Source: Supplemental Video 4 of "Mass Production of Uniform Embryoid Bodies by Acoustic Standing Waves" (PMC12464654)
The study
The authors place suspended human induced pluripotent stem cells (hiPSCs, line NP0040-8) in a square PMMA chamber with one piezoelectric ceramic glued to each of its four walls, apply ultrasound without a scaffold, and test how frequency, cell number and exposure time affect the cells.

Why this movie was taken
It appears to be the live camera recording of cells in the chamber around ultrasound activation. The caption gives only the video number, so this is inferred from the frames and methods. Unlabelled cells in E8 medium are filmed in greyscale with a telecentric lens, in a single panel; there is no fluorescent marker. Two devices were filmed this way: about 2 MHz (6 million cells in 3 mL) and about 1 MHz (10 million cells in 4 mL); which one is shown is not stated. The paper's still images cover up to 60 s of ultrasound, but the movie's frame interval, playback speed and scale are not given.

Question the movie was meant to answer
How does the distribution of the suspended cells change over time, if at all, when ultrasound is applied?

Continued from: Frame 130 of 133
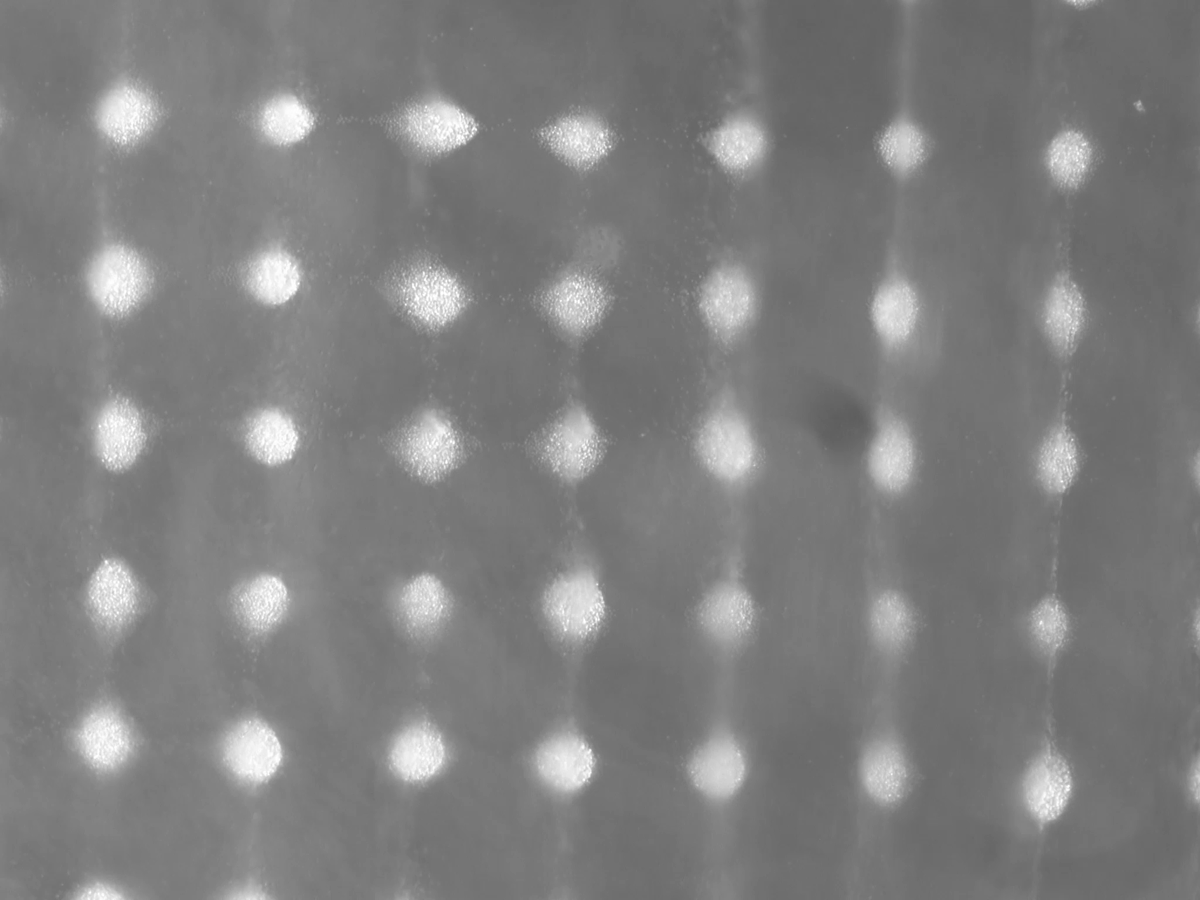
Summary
The system is a scaffold-free suspension of human induced pluripotent stem cells. The cells probably move passively, pushed by acoustic radiation force toward the nodes of two crossed standing waves. At frame 1 they are dispersed. Faint periodic patches emerge by about frame 11, and by frames 16 to 21 a square lattice of loose clusters is clear, so ultrasound probably started within this interval. Filling is slower on one side: the densest column has half its final scattered light by frame 21, the faintest only after frame 31, a delay that uneven lighting alone would not give. Bands of cells join neighbours, mainly along columns; through frame 71 the clusters tighten, the squares between them empty and many bands narrow to threads, fitting quick confinement across each column and slower sliding along it. From frame 71 to 130 clusters stay within about 2% of the lattice spacing and brighten only slowly, by 4 to 22% depending on the column, while loose cells come and go in the threads. The clusters stay grainy and often elongated, so the sound field still seems to set their form. Real times are unknown; the camera picture changes only about every fifth frame, which limits the timing.

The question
The distribution changes strongly: an almost uniform suspension becomes a regular lattice of cell clusters, which forms quickly, tightens and then holds. The movie answers this clearly for the pattern: compare frame 1 with frames 21 and 31 for formation, and frames 71, 90 and 130 for stability. It answers only partly as a test of ultrasound. Even spacing across the field strongly implicates standing waves, but the switch-on is not marked, no sound-off control is shown, and there is no time or scale bar. The spacing is about twice that in Supplemental Video 5, filmed through the same optics, as half-wavelength nodes at about 1 and 2 MHz should be; this is therefore most likely the 1 MHz device, with clusters about 0.75 mm apart. Cell-number and exposure effects cannot be judged. Nor is aggregation into embryoid bodies shown, because the cells are not seen released from the traps; acoustically levitated mesenchymal stem cells took about 10 hours to form spheroids (PMC8052426).

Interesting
1. Clusters differ in size and shape between nodes, and some stay small through frame 130. Embryoid bodies might inherit these differences, which can influence differentiation. I am confident of the variation but not its cause: the delayed filling suggests a weaker local field, but local supply may differ too. Pressure mapping plus cell counts per node would test it.

2. Threads between clusters empty and refill: one in the edge column on the denser side fades by frame 110, returns by 120 and is gone by 130. Streaming or supply from other depths may keep cells moving between nodes. I am moderately sure, because focus could mimic this. Tracking labelled cells and small tracer beads in three dimensions would separate these causes.

3. Smooth patches shift inside clusters whose outlines barely change. Cells may be rearranging before E-cadherin bonds hold them. I am unsure, as depth changes look similar. Mixing two labelled populations would reveal rearrangement; switching off sound after different exposures, with and without calcium or E-cadherin-blocking antibody, would show when clusters become adhesive.

